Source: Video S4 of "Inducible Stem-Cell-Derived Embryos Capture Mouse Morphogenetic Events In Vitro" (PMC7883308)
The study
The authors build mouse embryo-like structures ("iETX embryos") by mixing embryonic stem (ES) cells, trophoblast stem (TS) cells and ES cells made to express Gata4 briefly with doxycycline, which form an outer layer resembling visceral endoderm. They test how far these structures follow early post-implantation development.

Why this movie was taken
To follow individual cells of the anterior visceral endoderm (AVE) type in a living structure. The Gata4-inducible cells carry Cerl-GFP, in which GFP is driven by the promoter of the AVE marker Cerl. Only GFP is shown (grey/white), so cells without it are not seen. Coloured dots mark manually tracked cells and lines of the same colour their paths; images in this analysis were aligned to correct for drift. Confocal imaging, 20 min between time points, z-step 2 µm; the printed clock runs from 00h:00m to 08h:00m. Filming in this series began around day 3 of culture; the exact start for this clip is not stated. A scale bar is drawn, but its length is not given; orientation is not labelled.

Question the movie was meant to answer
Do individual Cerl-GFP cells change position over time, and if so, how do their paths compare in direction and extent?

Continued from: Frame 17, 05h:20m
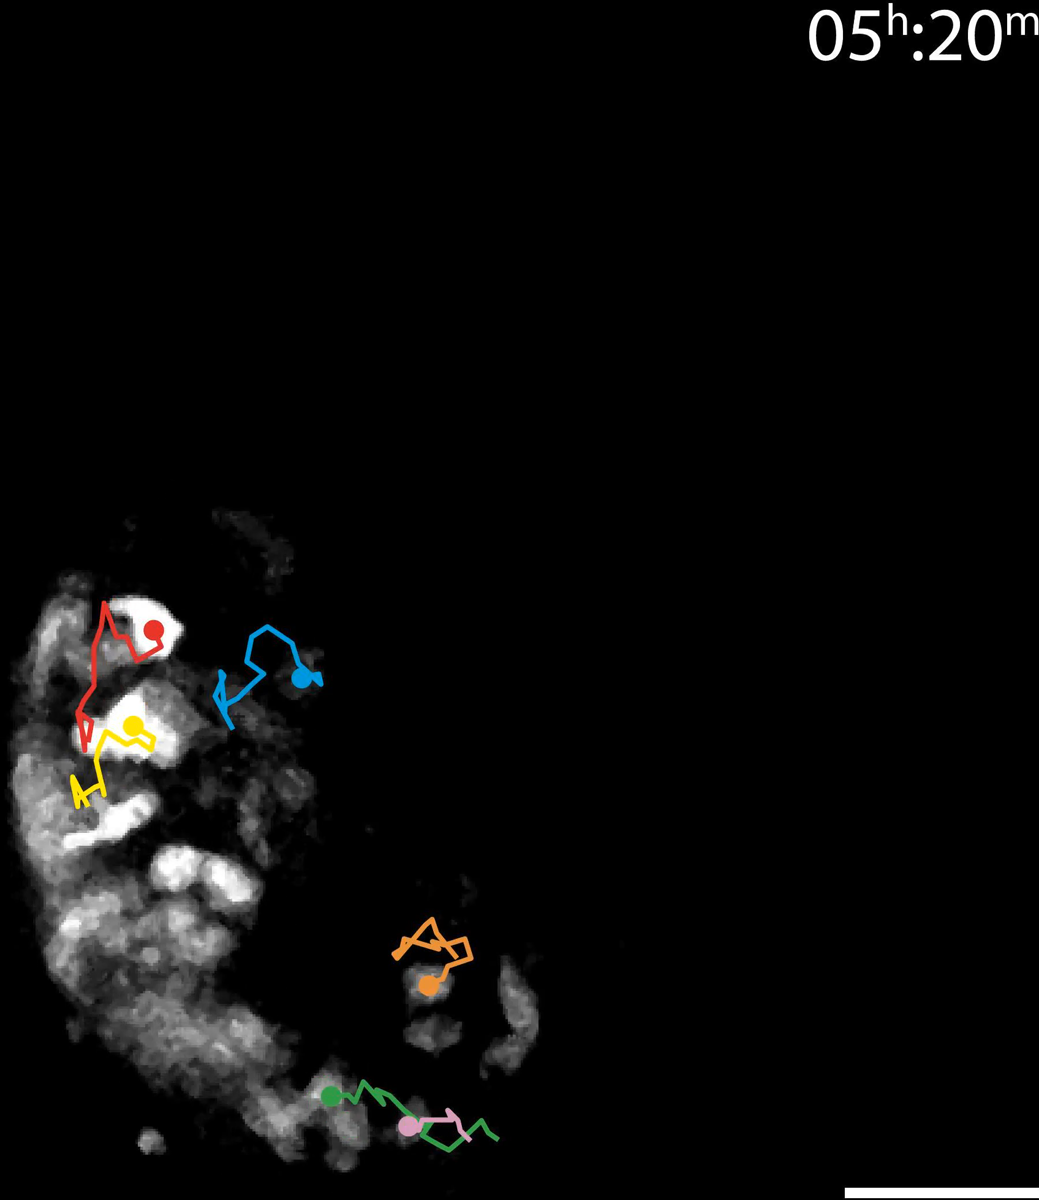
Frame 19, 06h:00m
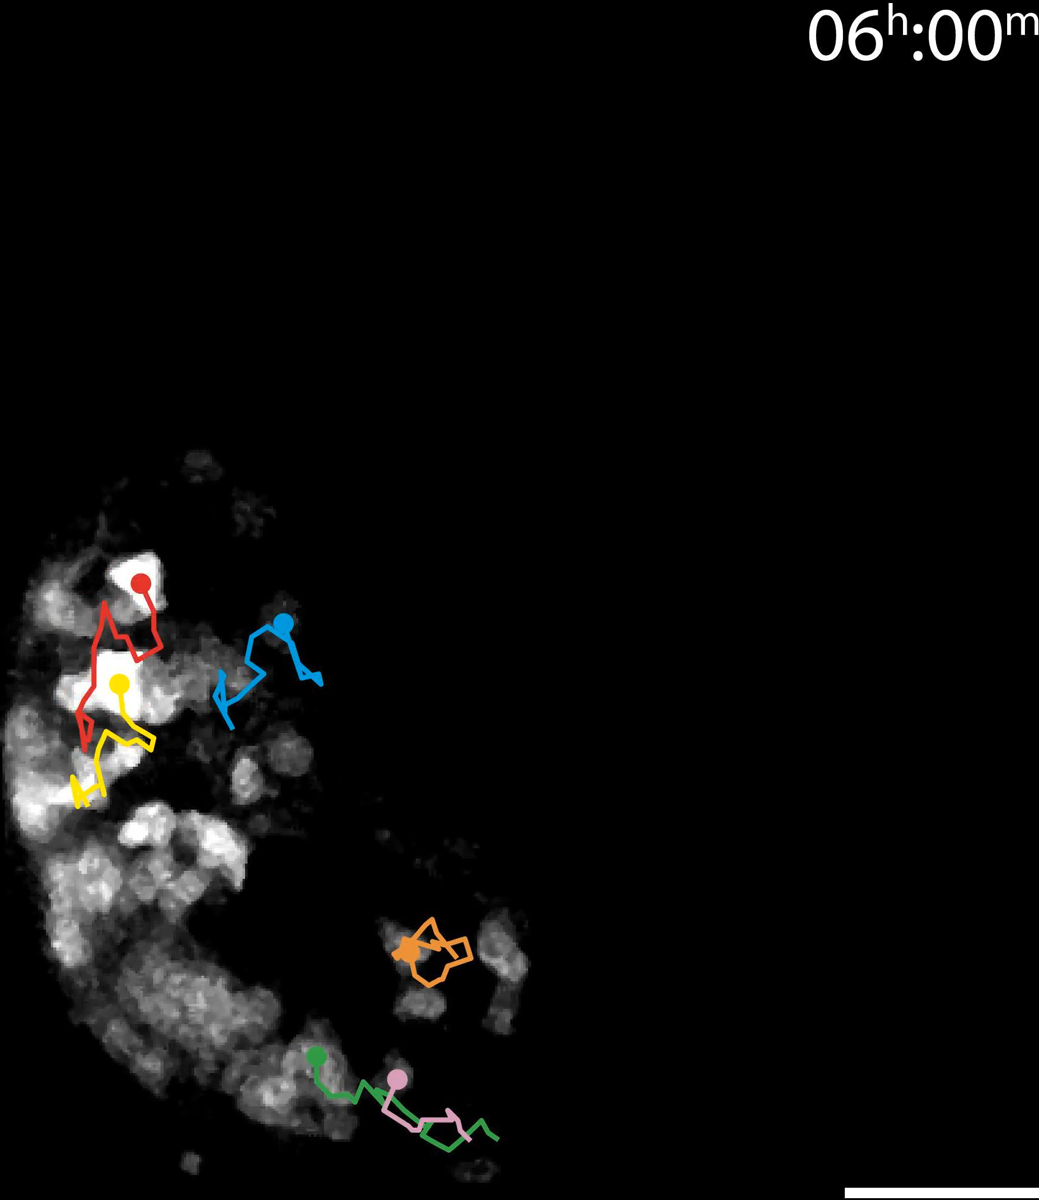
The Cerl-GFP layer moves mostly as one unit, with little evidence of independent migration. All six tracked cells travel a similar distance toward the end of the crescent nearest the very bright cluster, and its outline shifts too. The faster second step is nearly parallel in most of them, pointing to rotation, growth or residual drift. The bright pair's spacing barely changes, nor does the far-end cell's distance to it, so the shortening I favoured remains paused. The inner faint cell moves with its neighbours and loops back, leaving little net displacement despite its long path.

Individual shapes still change. The upper bright cell pulls in its curved arm and becomes a compact wedge, so any wrapping around a Cerl-negative neighbour was brief. The two bright inner bodies remain distinct and similarly bright after 40 minutes, which fits two separate neighbouring cells as well as daughters of one division. One extends toward the dimmer cells and borders a dark gap, perhaps respreading within the layer, although neighbour crowding could also reshape it.

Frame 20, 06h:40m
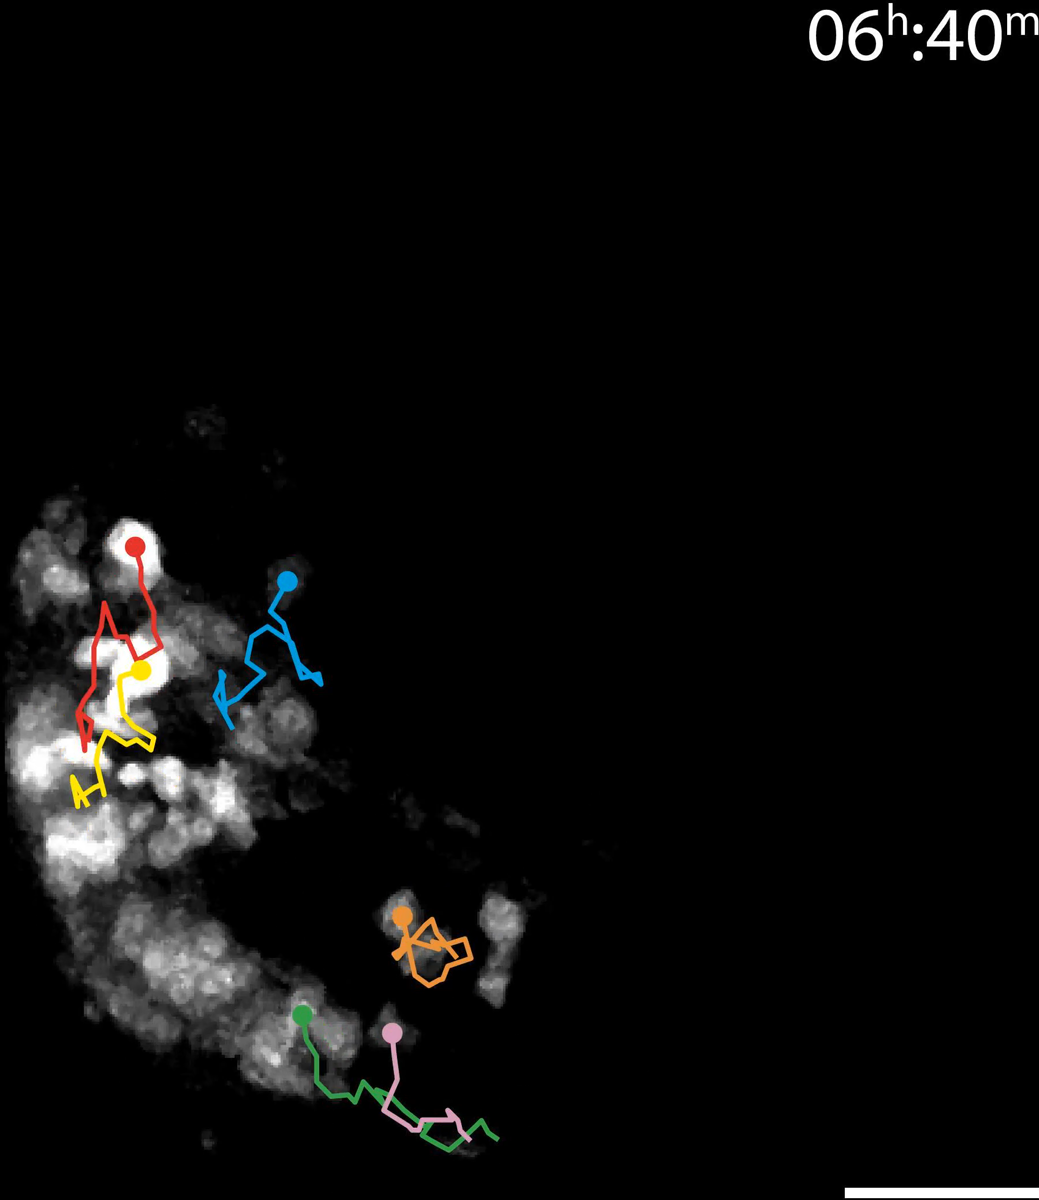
The lower bright Cerl-GFP cell now breaks from the shared motion of the layer. The other five tracked cells again travel similar distances toward the leading end, so that component is mostly rotation, growth or drift. By its track, the lower cell barely moves for 20 minutes, then shifts inward. Its gap to the upper cell widens to about 1.9 times the starting value, while the far-end cell gains on it but not on the upper cell. This is one cell lagging, not renewed shortening of the layer.

The lagging cell's body becomes compact with a curved tail toward the flank, perhaps an attachment holding it back, or an overlapping neighbour. The upper cell rounds up.

The two bright inner bodies that might be daughters shift closer to the flank cluster, and a small bright body now lies beside one. It could be a protrusion, a cell fragment or a cell moving in depth, so the division reading gains no support. A flank cell just below brightens; overlap or depth is as likely as increased Cerl expression.

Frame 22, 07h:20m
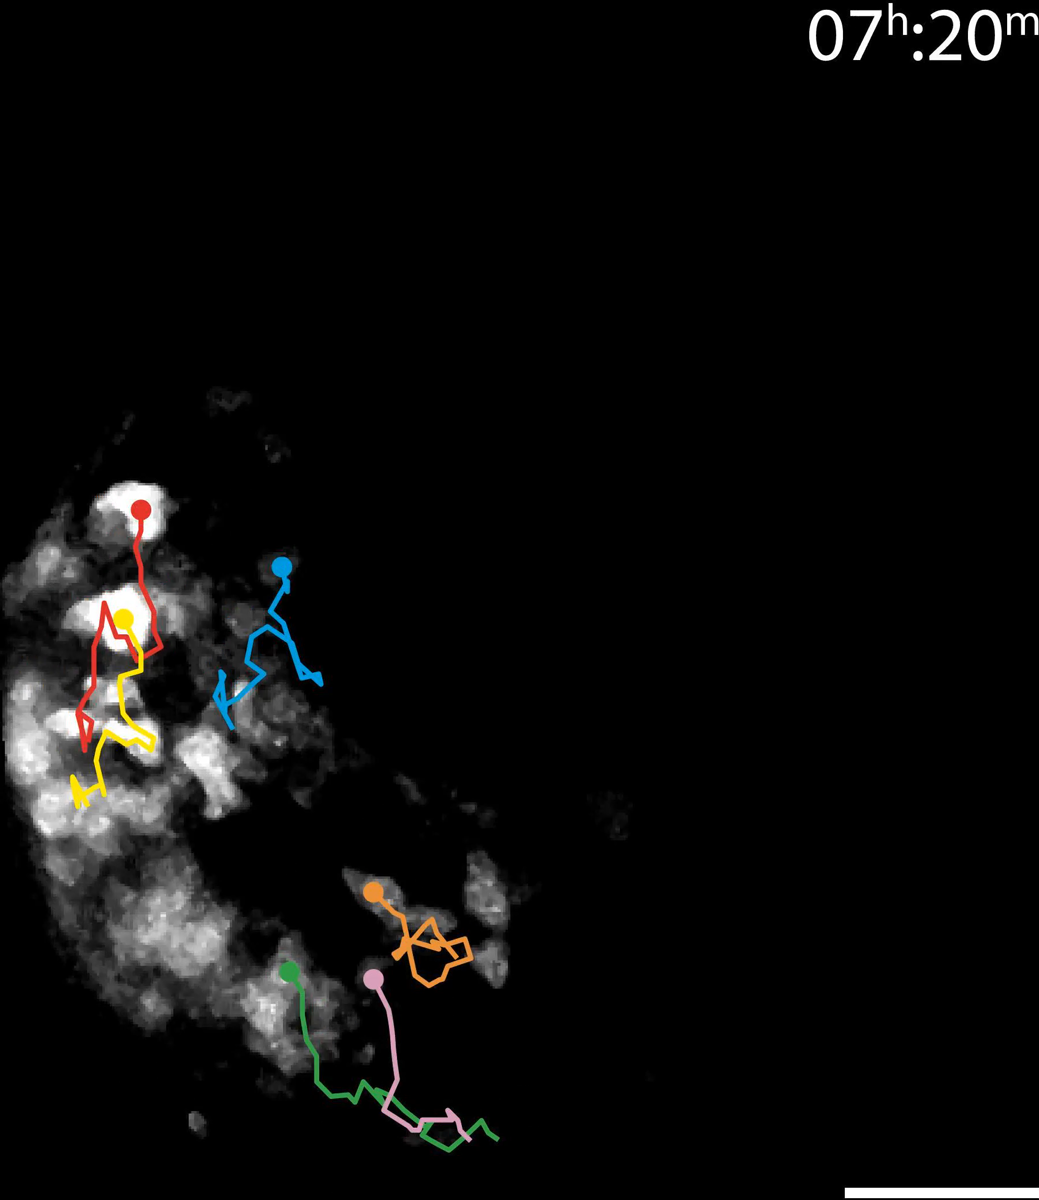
The lower bright Cerl-GFP cell catches up, so its lag was temporary. By 07h:00m its curved tail no longer joins it to the dimmer cells behind. In the next 20 minutes it advances faster than the upper bright cell, narrowing their gap to about 1.7 times the starting value. This order fits a migrating cell releasing its rear, although the tail could have been a neighbour and released tension could move the cell. The upper cell, round before, turns angular and then caps a dim neighbour.

The inner faint cell tapers toward the crescent and moves that way more than its neighbours, hinting at its own protrusive movement. All tracked cells still share a net shift toward the leading end, so bulk motion contributes.

The small body joins the adjacent bright inner cell, making a protrusion more likely than a fragment; division remains unproven. The flank cell that had brightened dims again, favouring depth or overlap over new Cerl expression.

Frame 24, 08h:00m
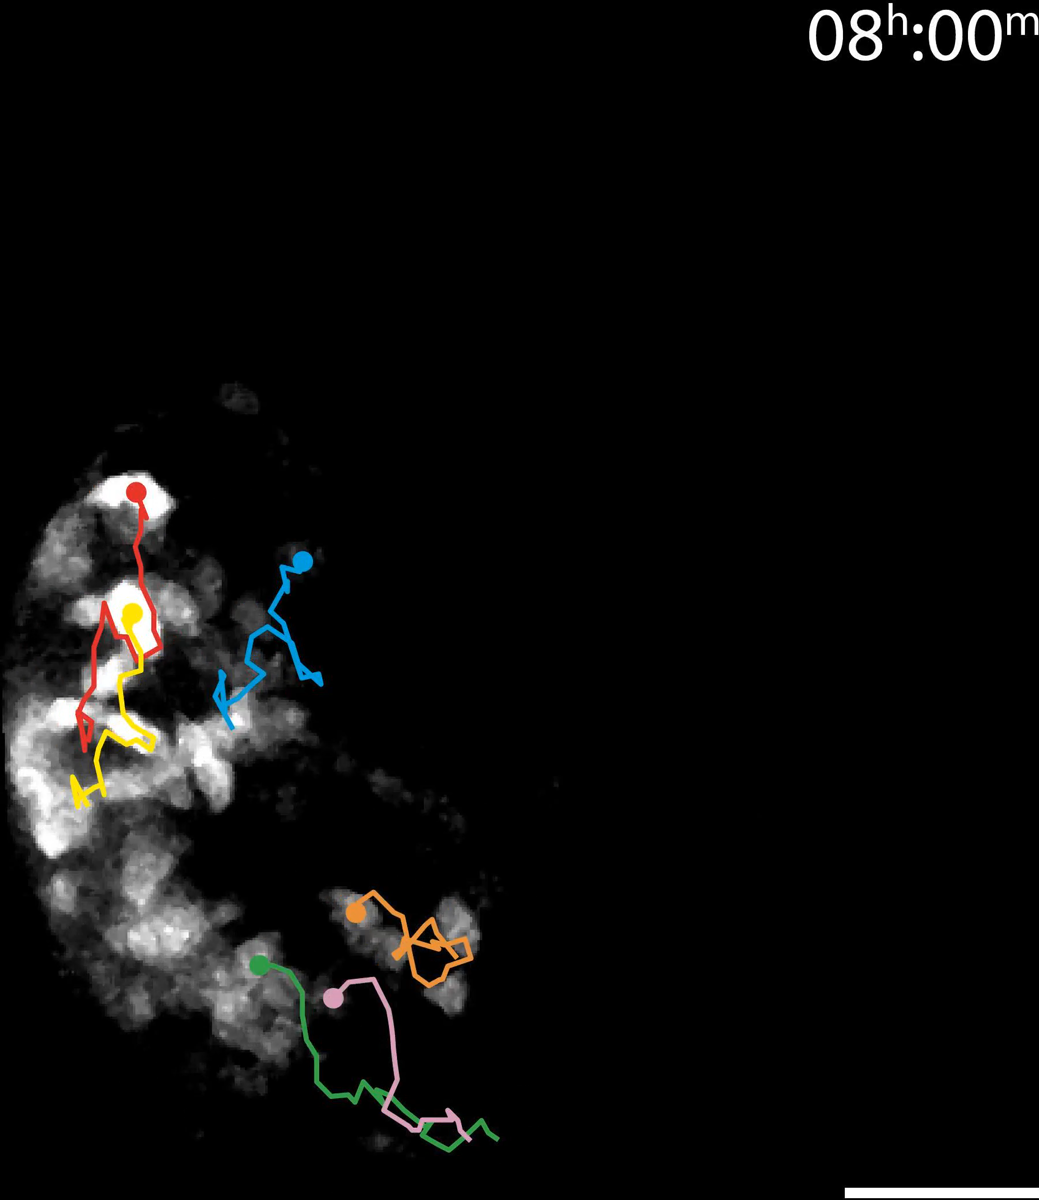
The Cerl-GFP layer now seems to turn along its curve. The far-end cell and its companion slide toward the flank, the bright pair fall back slightly before advancing, and the upper faint cell moves away from the crescent. Partial rotation could explain these different directions, but the spacing between the upper faint cell and the leader grows, so the layer also deforms.

The leader flattens into a cap over its dim neighbour and again pulls ahead of the lower bright cell. Active spreading or tension could do this. The inner faint cell's neighbours now move with it, at least as far, weakening the protrusive movement I suggested. Untracked bright flank cells border a dark space, perhaps around a Cerl-negative neighbour.

Over eight hours, the bright pair's gap has about doubled, while the far-end cell has come more than a quarter closer to the lower bright cell. The tracked cells have also moved roughly 20–40° around the structure in one sense, leaving the distal tip for the flank. In a wider recording of apparently the same structure, the interior turns the same way by only about 6–10°. Whole-body rotation therefore contributes but probably does not account for most of the travel; migration or sliding of the outer layer would. Arrival at an embryonic–extraembryonic boundary is not demonstrated.

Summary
In iETX embryos, Gata4-induced cells form a layer resembling visceral endoderm. Some switch on Cerl-GFP, the AVE marker. In mouse embryos, AVE cells migrate while secreting Nodal and Wnt antagonists that help position the primitive streak. Here Cerl-positive cells already form a crescent from the distal tip up one flank at 00h:00m, with very bright cells among dimmer ones. The axis comes from a wider recording of apparently the same structure.

Early shared shifts were largely bulk movement. By 03h:00m the leading bright cell had elongated and separated from the bright cell behind it; by 04h:20m it was compact and the trailing cells were catching up. At 05h:20m two bright bodies replaced one, more likely a neighbour coming into view than a proven division. Shared bulk movement dominated near 06h:00m. The lower bright cell lagged at 06h:40m, then caught up by 07h:20m. By 08h:00m the leader capped a dim neighbour at the crescent's leading end, while the far-end cells had slid toward the flank. The layer probably combines movement of cells along the structure with partial rotation, tissue deformation and local rearrangement; active crawling is plausible but unproven.

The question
Yes, Cerl-GFP cells change position, sharing a direction but not an extent. Comparing 00h:00m with 08h:00m, all the tracked cells share a proximal component, away from the distal tip. Using the scale of the wider recording, net displacements are about 77 µm for the far-end cell, 67 µm for the leader, 52 µm for the lower bright cell, 48 µm for the upper faint cell and 29 µm for the inner faint cell, after a looping path. The late-tracked companion covers about 52 µm in a shorter period. The leader's net rate is about 0.14 µm/min; its jittery path is twice as long. The authors report directional movement toward the proximal end, averaging about 0.2 µm/min across structures. Relative movement is also clear: the bright pair's gap nearly doubles, and the far-end cell comes about 29% closer to the lower bright cell. Frames at 03h:00m, 04h:20m and 06h:40m show the uneven progress. The interior turns by only about 6–10° while the tracked cells move roughly 20–40° around it, so rotation probably explains a minority of the travel. Sliding of the whole outer layer, or roll out of the plane, cannot be separated from cell migration here.

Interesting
1. The leader starts behind dimmer cells and finishes at the leading end, with only very faint cells ahead, changing from tapered to compact to cap-shaped. It may crawl past its neighbours, or they may leave view. Moderate confidence in the rearrangement, low in crawling. Membrane and F-actin labels, with Rac or Arp2/3 inhibition, would test this.

2. The far-end cells advance until the distal tip, the crescent's original far end, is nearly empty of signal. Collective migration, contraction or sliding of the outer layer could cause this, with some help from rotation. Good confidence in the relative approach, low in mechanism. Labelling all nuclei and tracking in 3D would separate them; local laser cuts would test tension.

3. Bright cells border dark spaces, notably on the flank at 08h:00m. Cerl-positive cells may intermingle with Cerl-negative neighbours, and so need to move around them, as AVE cells do by intercalation in embryos (PMC3274502); gaps or depth are alternatives. Low confidence. A constitutive marker in the Gata4-inducible cells and a membrane label would reveal what fills the spaces.

